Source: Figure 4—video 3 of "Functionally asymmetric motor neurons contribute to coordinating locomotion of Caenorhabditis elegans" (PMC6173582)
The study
The authors use optogenetic tools, behaviour tracking and calcium imaging to ask what the AS motor neurons do in worm locomotion. These cholinergic neurons of the ventral nerve cord contact dorsal muscle and the inhibitory VD neurons.

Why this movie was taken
It is one of a set in which light is aimed at the anterior, midbody or posterior part of the body; this is the midbody case. A freely moving young adult on agar expresses ACR1, a light-gated chloride channel used to hyperpolarise neurons, in AS neurons. One panel, greyscale with no fluorescence readout; the worm is dark. A banner, "Blue light on segments 5-6", shows the body divided into 11 segments with the lit ones in blue. The caption gives 20 s before light, then 470 nm light at 1.8 mW/mm2 (Methods say 70 µW/mm2 for ACR1). Playback is stated as 3x speed (75 f/s); real time per file frame is unsure. No clock or scale bar is visible in the frames seen.

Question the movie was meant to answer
Does inhibiting midbody AS neurons change crawling or bending along the body, and if so, where?

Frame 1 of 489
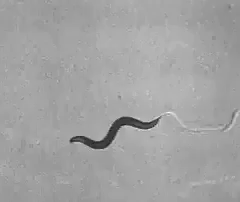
The worm is in its unperturbed state, with its motor circuit shaping the body into alternating bends along its whole length. No light banner is shown, so the ACR1 channels should still be closed. Its slender tail meets a sinuous groove in the agar, while the blunter head, with a paler pharyngeal region, points away from it. This suggests forward crawling, although one frame cannot show speed or wave propagation.

*C. elegans* crawls on its side, so these bends are dorsal and ventral. From other work, cholinergic motor neurons contract muscle on one side while GABAergic D-type neurons relax the opposite side; during forward crawling the bends travel from head to tail, helped by B-type neurons and stretch feedback. AS neurons contact dorsal muscle and VD neurons, which inhibit ventral muscle, so their activity should favour dorsal bending in two ways. Which side is dorsal cannot be told here.

Light on segments 5-6 should open ACR1 and, through its chloride conductance, silence midbody AS neurons while sparing those in front and behind. If they are needed only locally, bending should change there; if they help pass the wave along, the posterior should falter too. The smooth midbody and tail bends here are the baseline.

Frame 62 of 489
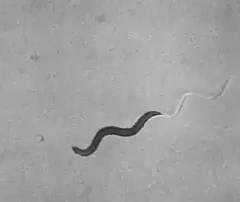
The worm is crawling forward steadily, with its motor circuit sending bends from head to tail. This confirms the earlier inference: agar landmarks drift past the body from head toward tail, and the tail keeps leaving a fresh sinuous groove while tracking keeps the animal in view. The head swings to one side and then the other, and each new bend reappears at the midbody and then near the tail. The tail leaves largely along the groove, so the body follows its own path with little slip, turning backward-travelling bends into thrust.

Underneath, dorsal and ventral muscles are probably contracting in alternation, with B-type neurons relaying each bend backward and AS neurons supporting its dorsal phase, though this movie shows neither activity. No light banner is present, so the slightly shallower bends in the latest posture are probably ordinary variation. The baseline is an uninterrupted wave through the midbody and continued forward progress.

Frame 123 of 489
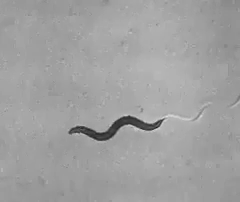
The worm's motor circuit keeps up an unbroken forward rhythm, running about two and a half undulation cycles in this interval. Each head bend travels through the midbody to the tail while the next, opposite bend forms behind the head. An agar mark just ahead of the nose ends up alongside the rear half of the body, so the worm has advanced a little over one end-to-end body length, or somewhat less than half a length per cycle. Bends of the same side lie about 0.54 of that length apart, so most of each wave is turned into thrust, with a modest slip.

The midbody bends deepen again, supporting the view that the earlier shallowness was ordinary variation. The direction of travel also curves gently, and one head bend is especially deep. Head and neck motor neurons are probably steering, with the body following the new path.

No light banner has appeared, so AS neurons should still be uninhibited. This sharpens the baseline: midbody bends reverse regularly, about every 12 frames, and reach the tail.

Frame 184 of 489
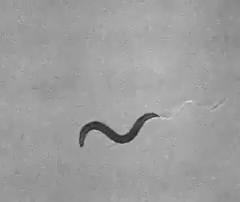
The worm is still crawling forward, and its circuit now makes deeper bends without losing wave propagation. The first cycle resembles the baseline. Then the head curls strongly to one side, and that bend occupies the front third of the body before reaching the midbody, while the head swings deeply the other way. The midbody therefore inherits a large bend from in front of it, as expected if B-type neurons and stretch feedback relay curvature backward, though this movie shows neither.

Because both sides deepen, this looks like greater head-bend amplitude plus some reorientation, rather than a one-sided steering bias; head motor neurons are the likely source. The rhythm eases slightly, to about two and a quarter cycles in the interval, with the last cycle the longest; the worm still advances about one end-to-end body length, with the groove sliding tailward relative to the body.

No light banner is shown, so AS inhibition should not explain the change. The baseline thus includes sizeable spontaneous variation in depth and pace, and a single deep or shallow midbody bend after light onset would be weak evidence of an effect.

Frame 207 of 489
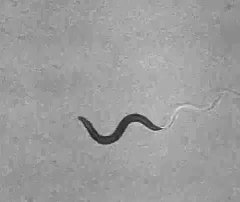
The worm's motor circuit carries the deep bend it formed up front backward through the midbody without losing it, while the head builds the opposite bend. About six tenths of a cycle passes, and slowly: the front third takes about 20 frames to swing from one side to the other, against about 12 earlier. The large bend of the front third now lies behind the midbody, the former midbody bend has shrunk into the tail, and a new deep bend spreads from the front third into the midbody. The head makes that bend in two steps, curling, straightening and then curling again to the same side, which probably delays the wave and turns the path. The tail stays in its groove, so the body is still moving forward.

This supports the earlier idea that the midbody inherits curvature from in front, probably through B-type neurons and stretch feedback, with AS neurons aiding the dorsal phase. The nearly straight stretch between the two opposite bends lies just behind the midbody.

No light banner is shown, so AS neurons should still be uninhibited, and this slowing cannot be their loss. A useful test after light onset is whether a deep anterior bend still crosses segments 5-6 and reaches the posterior body.

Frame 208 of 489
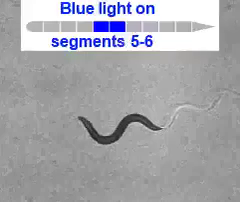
The light phase begins here: the banner now marks segments 5-6 as lit, so ACR1 in the midbody AS neurons should be starting to pass chloride and hold those cells below their active range. The body posture is the one of the previous frame, almost exactly, so this is the body's state at onset, not a response. From other work, such channels act fast, and whole-worm silencing stops locomotion almost at once (PMC6536681), but muscle tension and body shape follow more slowly, and the movie shows no neural activity.

The timing is useful. The broad, deep anterior bend already reaches into the lit segments, which run from its rear shoulder to the nearly straight stretch before the opposite posterior bend; in normal crawling its centre would move through them next. If that bend is dorsal, losing AS drive should weaken it directly; if it is ventral, reduced VD excitation could leave ventral muscle less restrained, with the deficit appearing at the following dorsal phase. The rhythm was already slower than earlier when the light came on, so slowing alone would not be a clear light effect.

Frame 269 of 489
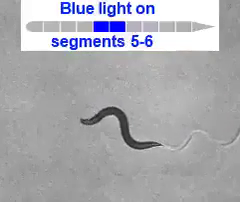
The worm keeps crawling forward, but its midbody fails to pass on one of the bends that reach it. The deep anterior bend present at light onset crosses segments 5-6 and reaches the posterior body. The next, opposite bend is well formed behind the head, yet loses more than half its depth at the midbody about two seconds after light onset, and only a shallow version reaches the tail. The following bend, on the first side, again passes through deeply.

Inhibited AS neurons could do this: weaker dorsal muscle drive, and less VD inhibition of ventral muscle, should both weaken dorsal bends. Whether the lost bend was dorsal cannot be seen, so the match is only a possibility.

The head still swings strongly, but holds a long double swing toward the first side, so the path veers that way and steering may share in the flattening. The body completes about one and a half cycles rather than two and a half, each bend takes longer to travel back, and the worm advances only about 0.7 of an end-to-end length, against a little over one before. Part of this slowing began before the light. Another bend of the affected side has now entered the lit region at full depth, offering a repeat test.

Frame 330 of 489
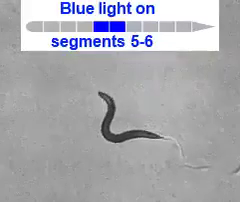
The worm keeps generating forward waves at its head, but most of these weaken as they pass through the lit midbody, leaving the body behind it under-bent. The bend that had just entered segments 5-6 crosses almost undiminished and reaches the tail. The next, opposite bend loses nearly half its depth at the midbody and fades behind it; the following bend, strong behind the head, also becomes very shallow, leaving the rear half briefly almost straight. The head still curls deeply, and its latest trunk bend fills the midbody at more than baseline depth, turning the path sharply.

Bends on both sides have now flattened, and one on the suspected side passed, so the loss is not simply one-sided. It is intermittent: the lit midbody can still bend deeply, but does so unreliably. Silenced AS neurons should cost dorsal drive directly; less curvature would probably also give posterior B-type neurons weaker stretch feedback, impairing propagation. The rhythm stays near one and a half cycles, while the worm advances only about two-thirds of an end-to-end body length, so thrust falls but crawling persists. Steering or light sensing could still contribute.

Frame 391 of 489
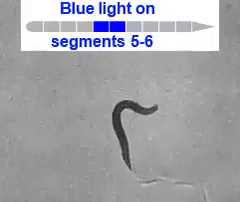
The worm's head circuit keeps bending to and fro, but the trunk behind it no longer carries most of that bending backward. The deep bend already in the midbody at the start does travel to the tail, probably helped by the groove already cut. The next bend, on the opposite side, is clear in the front third, loses more than half its depth at segments 5-6 and is gone behind them. The bend after that reaches the midbody at moderate depth, then fades, and the next opposite bend is almost abolished at the midbody. The worm is then nearly straight behind a sharply curled head, and its rear half is still straight at the end.

This supports failed propagation: without AS drive, midbody muscle probably bends too little to recruit posterior B-type neurons through stretch feedback. B and AS neurons have also been proposed as body rhythm generators (PMC5780042), so a lost local rhythm is another possibility. One side loses more, but the head also swings deeper to the other side and the path turns that way, so steering may account for part of it; dorsal remains unidentified.

The rhythm quickens a little, to just under two cycles, still short of the two and a half before light. Net progress falls further, to a little under half an end-to-end length, less than half the baseline per cycle, partly because the path is turning.

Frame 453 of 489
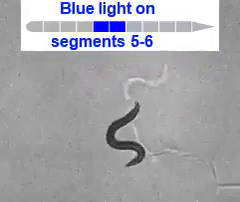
The worm has switched from forward to backward crawling. It advances briefly, pauses with only its head swinging, then leads with its tail: the tail leaves the old groove and cuts a new path, while the head retreats from a fresh groove of its own. It backs up faster than it had lately been crawling forward.

Bends now begin at the tail and travel headward, probably because reversal interneurons such as AVA have recruited A-type motor neurons, which can generate the backward rhythm themselves (PMC5780044). With segments 5-6 still marked as lit, a bend of about baseline depth passes through the midbody on the side that had faded most in forward crawling, and a deeper opposite one now occupies it. Near the tail, bends reach roughly twice their baseline depth.

So the rear can still bend strongly, which supports failed forward propagation over a weakened rear. The midbody can also bend well to both sides with the light on, so it is not paralysed; the loss seen so far belongs to forward crawling, and A-type drive may compensate for it in reverse. The reversal could be spontaneous, blue-light avoidance, or an AS effect; one event cannot decide.

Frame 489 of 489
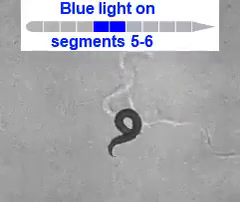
The worm finishes its reversal and then makes a tight, omega-like turn, a manoeuvre that often follows reversals. At first, bends on both sides travel from the tail through the lit midbody toward the head as the tail leads. Backward travel then stops. The head straightens and curls rapidly until it meets the trunk, closing a loop, while the tail bend shrinks toward the tip, hinting that forward motion is restarting.

From other work, omega turns are ventral, with head neurons such as SMD and RIV implicated in the first head bend (PMC3614513), and even deeper coils go through the ventral side (PMC5030097). If this loop is ventral, the deep midbody bend seen earlier in the reversal was dorsal, and dorsal bending at segments 5-6 survives during reversal, probably through A-type drive. The same rule has an awkward consequence: the side of this loop is the one whose bends faded most in forward crawling, so the larger loss would have been ventral, not the dorsal loss that AS wiring predicts.

Lost AS excitation of dorsal muscle and VD neurons could help the body bend so far ventrally, but spontaneous turns look similar. The movie supports impaired forward propagation, not local paralysis; causing the reversal and turn remains unproven, and light-off recovery is not shown.

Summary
The worm crawls by alternating dorsal and ventral muscle contraction. Head bends travel tailward, probably relayed by B-type neurons and stretch feedback, with AS neurons supporting the dorsal phase. Frames 1-207 cover the stated 20 s, so one frame is about 0.1 s; the sister movies switch their light on at almost the same frame.

Before light, bends crossed the midbody and reached the tail at about two and a half cycles per 61 frames (about 2.5 s each). From about frame 180 the bends deepened and the rhythm slowed on its own. Light on segments 5-6 began at frame 208, when ACR1 should have started silencing midbody AS neurons. By frame 269 one bend had flattened at the midbody; by frame 330 bends on both sides had faded there, while some still passed. Progress fell from a little over one end-to-end length per interval to about two-thirds, then under half by frame 391, when a deeply bent front was attached to a nearly straight rear. The rhythm slowed to about one and a half cycles per interval, then rose to just under two. Near frame 417 the worm reversed, passing bends headward, and by about frame 480 it had closed an omega-like loop, with the light still on.

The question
The movie answers this partly. With midbody AS neurons lit, forward crawling continued but became slower and less effective, and bends were often lost at segments 5-6 and behind them while the head and front third still bent strongly. Compare frames 1, 184 and 208 with frame 391; the intervals ending at frames 269 and 330 show bends fading. This supports a role for AS neurons in passing the forward wave backward. It is not local paralysis: some deep bends crossed the midbody in forward crawling, and both sides bent well there in reversal.

In the sister movies, lighting segments 3-11 nearly froze the trunk wave, lighting segments 3-4 weakened bends from the front backward, and lighting segments 9-10 left midbody bends at full depth. A deficit at and behind the lit region fits this pattern.

It remains one worm, without calcium readout, light-only control or recovery. The path turned steadily to one side during light, so steering contributes. Blue-light sensing could too. ACR1 in worm neurons responds to about 1 µW/mm2 (PMC6536681), so scattered light may silence neurons beyond segments 5-6. Dorsal-specific loss is unproven.

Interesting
1. The lit midbody bent well to both sides during reversal (frames 417-470) but often failed during forward crawling. A-type neurons, which can generate the backward rhythm themselves (PMC5780044), may compensate, making AS neurons more important forward. Confidence is low to moderate, from one reversal. Trigger reversals optogenetically with and without midbody AS inhibition and compare curvature.

2. Head and front bends continued while the rear was nearly straight, but more slowly than before light, and only part of the pace returned by frame 391. Head and body rhythm generators can run separately (PMC5780042), so the head may keep going without midbody feedback yet be slowed by its loss. Some slowing came before the light, so confidence is moderate for persistence and low for cause. Measure head frequency over many trials, including animals raised without retinal, which ACR1 needs in worms (PMC6536681), and *lite-1* mutants.

3. The side that faded most forward is the side of the final loop. If the loop is ventral, as omega turns usually are, the larger loss was ventral and the path had curved dorsally, the opposite of a simple dorsal loss; worms lacking VD neurons circle ventrally (PMC3614513). Steering from the head may hide the AS effect. Confidence is low. Mark the vulva to identify ventral, and compare dorsal and ventral bends, turn frequency and turn depth with light-only controls.

